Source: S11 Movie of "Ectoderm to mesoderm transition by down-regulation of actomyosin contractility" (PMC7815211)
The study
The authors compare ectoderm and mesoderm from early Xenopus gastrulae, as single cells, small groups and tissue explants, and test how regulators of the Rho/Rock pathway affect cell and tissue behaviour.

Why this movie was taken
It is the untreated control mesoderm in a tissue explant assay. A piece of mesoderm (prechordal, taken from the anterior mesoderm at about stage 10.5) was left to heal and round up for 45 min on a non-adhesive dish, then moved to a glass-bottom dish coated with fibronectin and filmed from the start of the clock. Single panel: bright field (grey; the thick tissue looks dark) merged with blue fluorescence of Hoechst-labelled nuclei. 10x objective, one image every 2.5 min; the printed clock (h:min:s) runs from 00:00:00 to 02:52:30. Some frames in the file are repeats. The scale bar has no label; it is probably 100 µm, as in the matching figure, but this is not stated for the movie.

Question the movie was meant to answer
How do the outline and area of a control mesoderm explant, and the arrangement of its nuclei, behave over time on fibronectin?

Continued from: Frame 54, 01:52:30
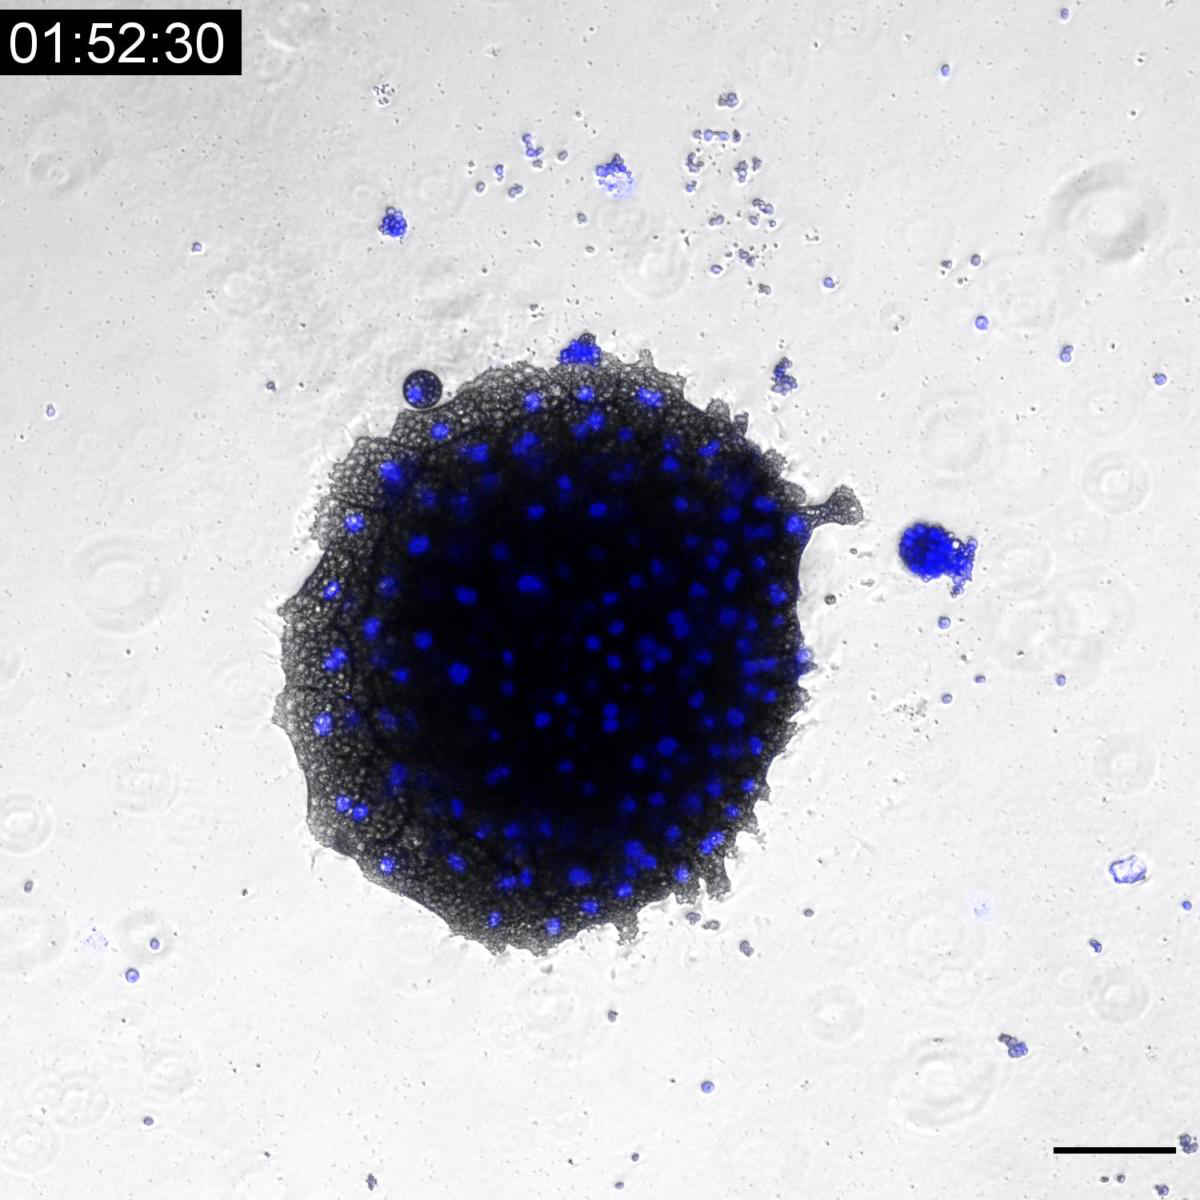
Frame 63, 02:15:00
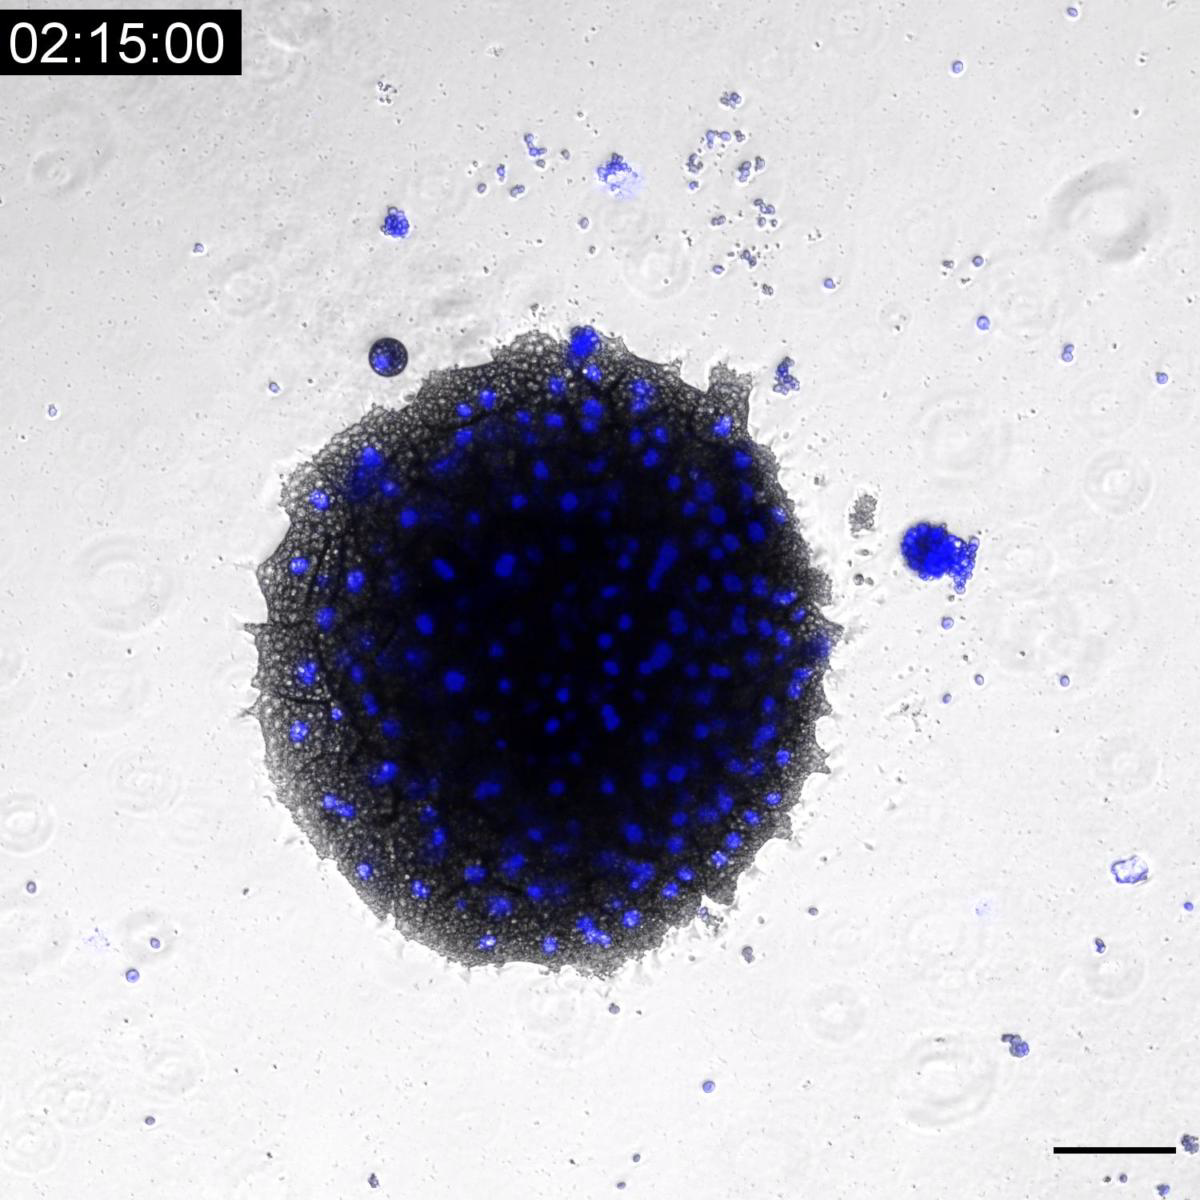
The mesoderm regrips the flank it lost, then tears loose again and recovers faster. Until 02:05 the right margin re-advances as a thin, granular edge, reaching the tethered extension and taking it back into the sheet. By 02:07:30 that margin has snapped inward, steep and dark, and the footprint has dropped by about a tenth. A notch already begun at the upper left shoulder widens, a second concave gap opens at the upper right, and spikes line the lower right. Loss at several sites within one frame interval suggests tension was released through the connected sheet, although a coordinated contraction could do the same.

The withdrawal leaves a yolk-filled fragment where the extension's tip was anchored. It carries no resolved nucleus, so it is probably torn cytoplasm, which supports the tethered-cell reading and suggests that the cell gave way before its adhesion to fibronectin did.

By 02:15 the gaps have largely closed. The footprint is roughly 15% larger than at 01:52, close to its 02:05 extent. Interior nuclei keep a recognisable arrangement: central ones edge back toward the right while that flank holds and shift left again when it fails, which ties the sheet's leftward displacement to one-sided detachment.

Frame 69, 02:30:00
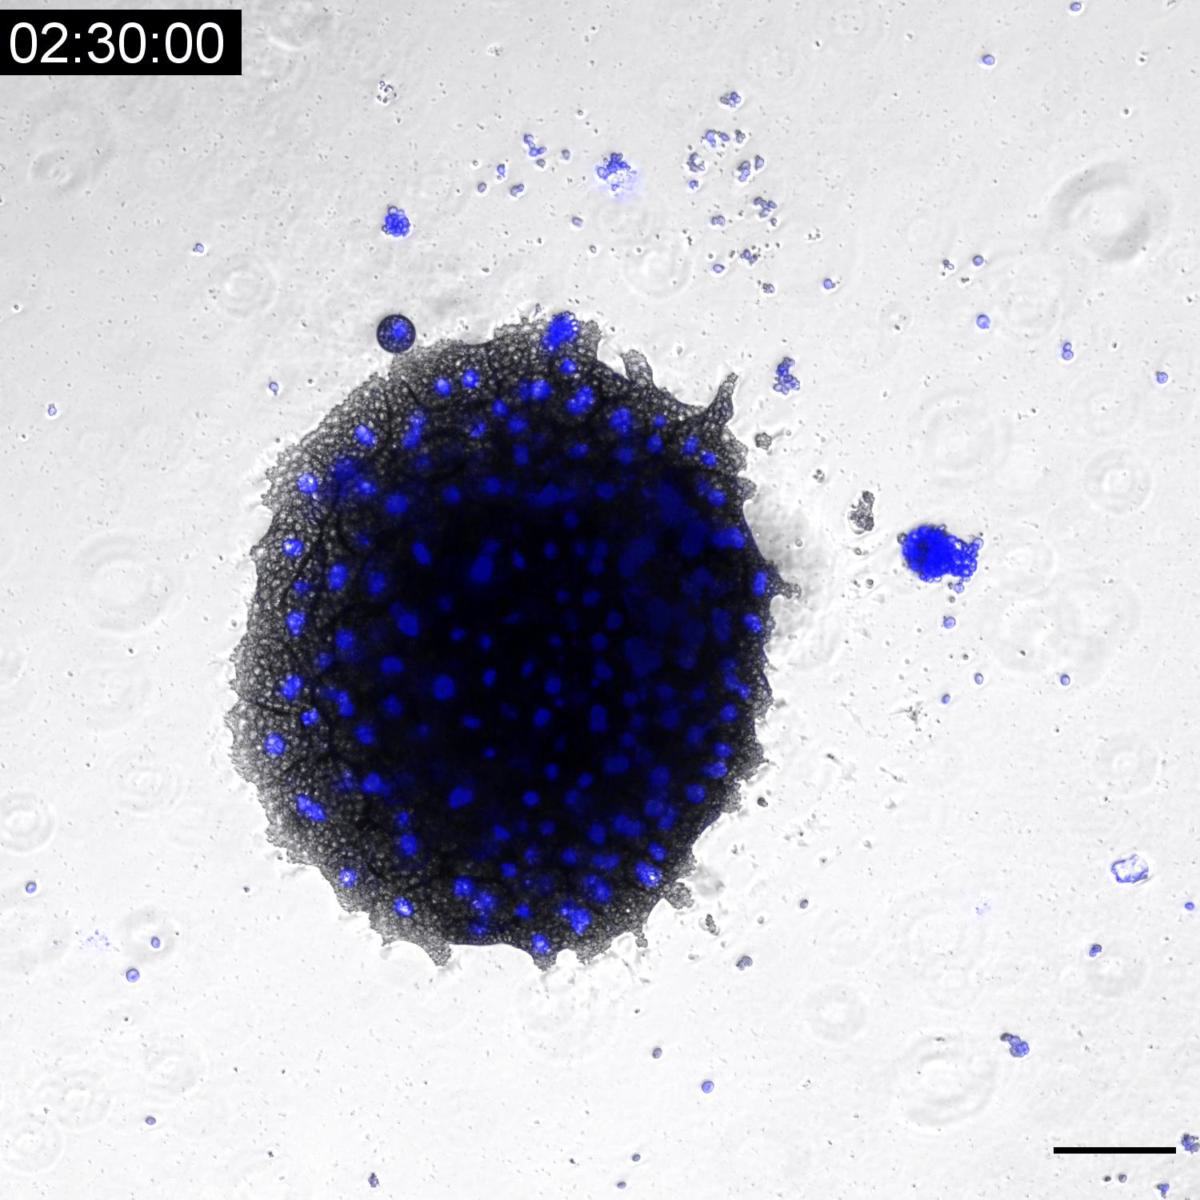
The mesoderm regains the flank once more, then loses it in its largest withdrawal since 01:45. Until 02:25 the sheet spreads and its footprint grows by roughly 7%, to about 2.2 times its starting size, although the lower margin is already pulling into a concave arc. Within one frame interval the right margin then recoils by more than half a scale-bar length, into a steep, nearly straight edge. A nucleated cell at its apex still grips fibronectin, and others are drawn into spikes.

Nuclei behind this edge blur, some already by 02:25. The basal layer has probably peeled upward, perhaps detaching inside before the margin failed, which favours tension-driven adhesion failure over crawling back. A faint, rounded shadow beside the edge is too out of focus to identify; it could be overhanging tissue or a pale, fluid-filled body uncovered by the withdrawal.

By 02:30 short protrusions begin regripping, but the footprint remains about 11% below its 02:25 extent. The left margin advances and interior nuclei shift that way in a recognisable arrangement, so the sheet stays cohesive.

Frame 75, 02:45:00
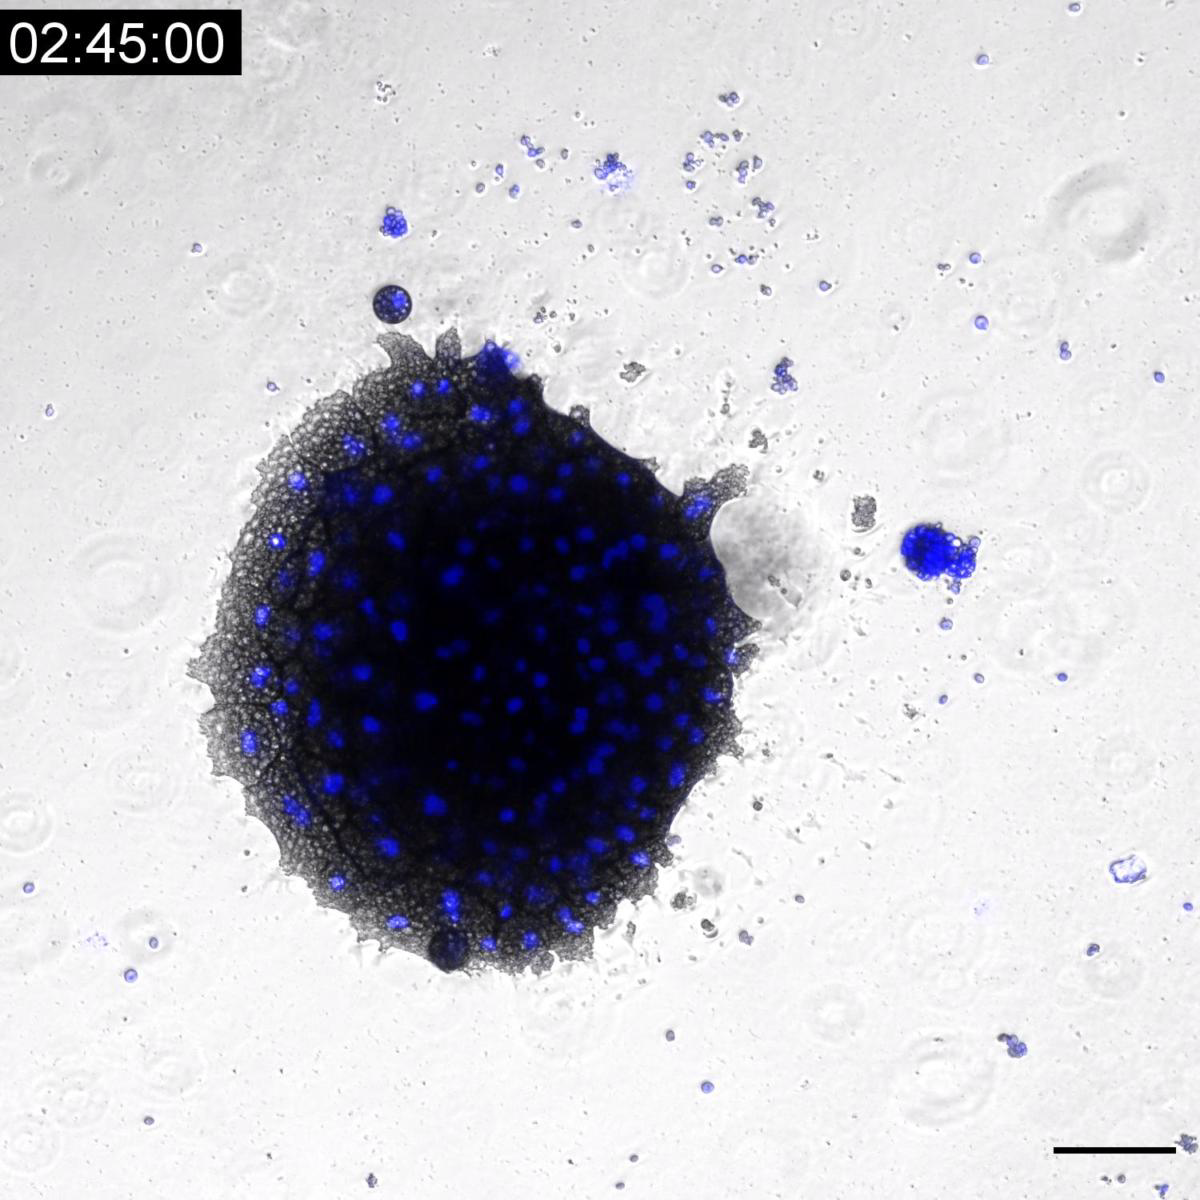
The mesoderm now loses its grip at successive sites around the margin, so spreading no longer outpaces withdrawal and the footprint ends slightly below its 02:30 size, by about 5–7%. The upper right shoulder gives way first, by 02:32:30, leaving a smooth concave gap and an anchored fragment without a resolved nucleus, again probably cytoplasm torn from a gripping cell. The lower right flank follows: its edge cells round up by 02:35, then are drawn into a straight, steep border by 02:37:30, probably by tissue tension. This flank regrips by 02:42:30, but the upper lobe then recoils within one frame interval.

In the lower margin, a dark body bulges from the concave arc and by 02:40 stands out as a ball with only hazy Hoechst signal, probably a cell that has let go and rounded up.

Nuclei behind the right edge sharpen again from 02:32:30, supporting a basal layer that had lifted and resettled. The left rim keeps advancing and interior nuclei follow in a recognisable arrangement, so the sheet shifts toward its more persistent adhesion. The shadow beside the right edge is now exposed as a pale, rounded body that stays put as the tissue recedes, perhaps a fluid-filled vesicle or lysed cell.

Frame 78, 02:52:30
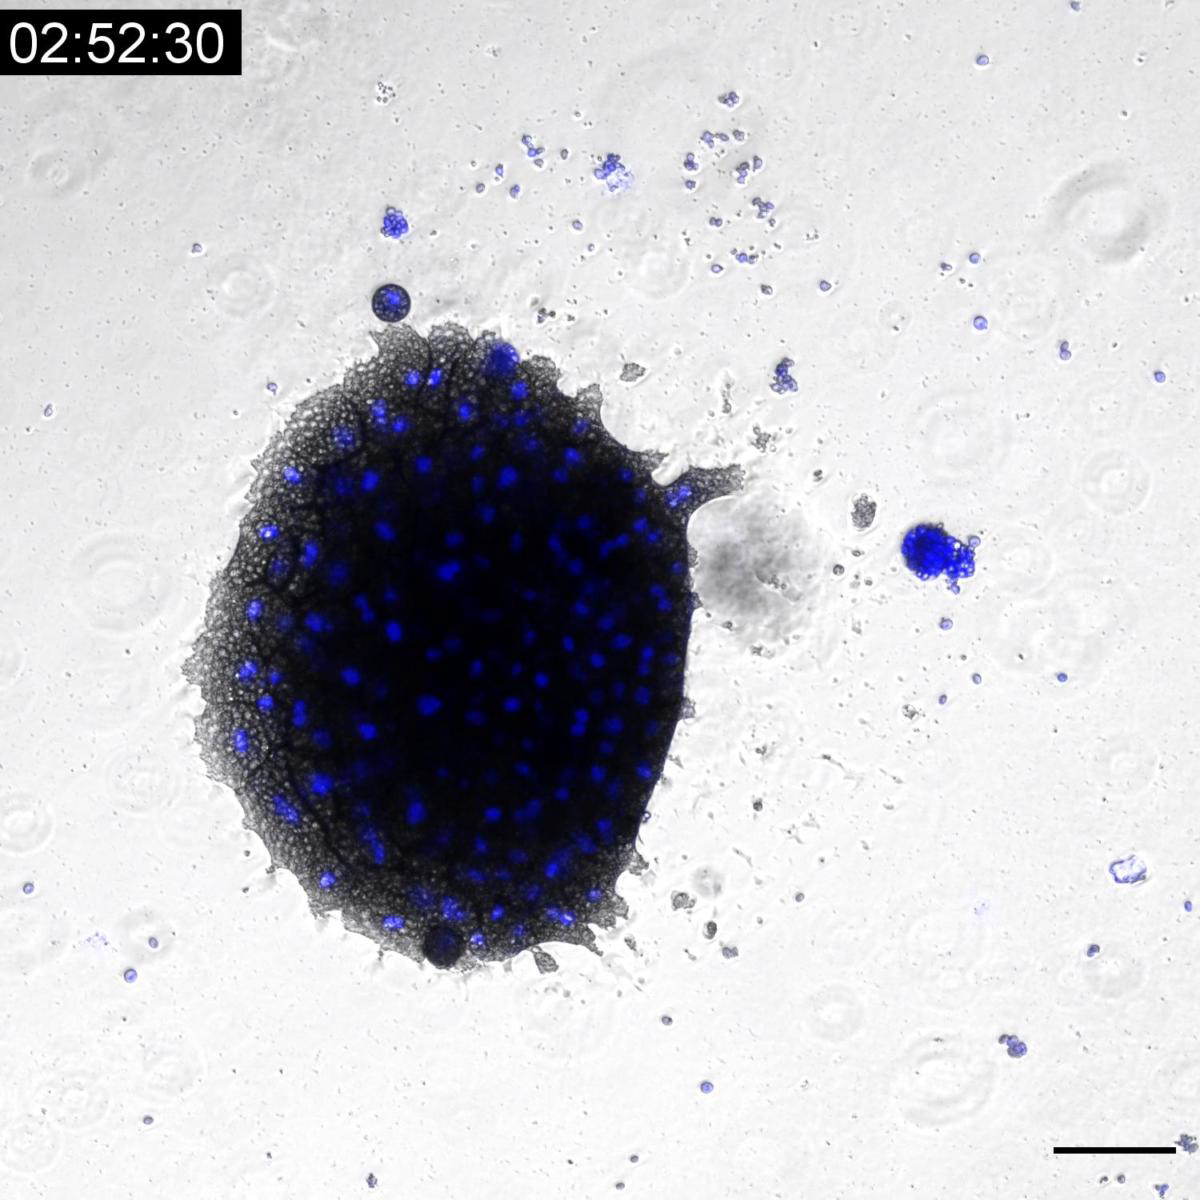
The mesoderm ends the movie as it has behaved since 105 min: one flank lets go while the rest holds or spreads. The recoiled upper shoulder regrips with short, yolk-filled projections. The right margin holds until 02:47:30. By 02:50 it withdraws and its edge cells round up, and by 02:52:30 they are drawn into a smooth, nearly straight, steep border. This repeats the 02:35–02:37:30 sequence, as expected if cells lose adhesion first and tissue tension then straightens the freed edge. The nucleated cell at the shoulder keeps its tip fixed while the tissue recedes, stretching its connection; cell–cell contact probably holds it to the sheet.

Right-hand nuclei crowd toward the receding edge, while the left rim creeps outward and central nuclei keep their arrangement. The footprint falls by about 5% from its 02:47:30 extent, but remains roughly 1.8 times its starting size. Control prechordal mesoderm therefore spreads on fibronectin cohesively but unevenly, with adhesion never fully overcoming tension and no nucleated cell clearly seen to migrate away.

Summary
Prechordal mesoderm spreads when integrin grip on fibronectin and edge protrusion outweigh the cohesion and cortical tension that keep it round. That mechanism comes from other work; this movie shows its outcome. Until about 22 min the explant smoothed its bulging margin without widening, while nuclei on its underside moved apart by about a fifth, so basal spreading probably began beneath an unchanged outline. A granular rim appeared by 37–40 min, but local withdrawals continued until 50 min. From 52 min the whole perimeter advanced, thinning into a translucent rim around a deep, opaque core, and the footprint had doubled by about 01:37. Edge withdrawals at 70–85 min recovered within about 5–10 min. From 105 min the right flank repeatedly let go, regripped and let go again, with the largest losses (10–14% of the footprint in 2.5 min) at 01:45, 02:07:30 and 02:27:30, while the left rim kept advancing. Net growth then nearly stopped: the footprint peaked near 2.2 times its starting size at 02:25 and ended near 1.8. The sheet stayed cohesive and ended displaced toward its steadier side. Tension released by adhesion failure probably explains the fast recoils; blocking integrin–fibronectin binding also makes related mesendoderm retract (PMC11360141).

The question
The outline changes from scalloped (00:00:00) to compact and nearly circular (00:45:00), then to a broad, nearly circular sheet (01:42:30) and a lopsided one with a straight, detached flank (02:52:30). Area stays within about 10% of its start for 50 min, doubles by about 01:37, then fluctuates between about 1.8 and 2.2 times its start. Nuclei spread apart in a recognisable arrangement from the beginning, reach the thin rim, and crowd where the edge withdraws; no nucleated cell clearly migrates away. The movie answers the question clearly for outline and the trend in area. It answers only partly for nuclei, because the thick core and changing focus hide many. A single explant cannot show variability, and the role of Rho/Rock needs the treated counterparts: in the companion movies a Rock-inhibited mesoderm explant expands about fivefold without a withdrawal large enough to reduce its area, while control ectoderm stays near its starting size.

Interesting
1. Margins recoil within one 2.5 min interval, leaving yolk-filled fragments gripping fibronectin. Some cells may tear before their adhesions release. Several times, edge cells first round up and are then drawn into a smooth border. The steady spreading of the Rock-inhibited explant fits contractility as the source of the recoil, but is one explant. I am confident of the recoil, moderately so of tearing. Membrane and integrin labels, traction force microscopy and faster imaging with myosin inhibition would test this.

2. A nearly round explant becomes one-sided, with the left rim persisting while the right repeatedly fails. Early failures occurred elsewhere, including on the left, so the bias may emerge from tension within the sheet; uneven fibronectin or retained anterior–posterior polarity could also explain it. I am unsure. Explants marked for their original orientation, on substrates with measured fibronectin, would separate these.

3. A shed, rounded cell stays spherical just beyond the upper margin throughout, displaced outward as the tissue advances, without visibly spreading or being incorporated. It may be dying or lack working adhesion; a need for neighbours is less likely, because single mesoderm cells spread and crawl on fibronectin in another movie of this study. I am confident of its behaviour, not its cause. Viability dye and adhesion labels would help.

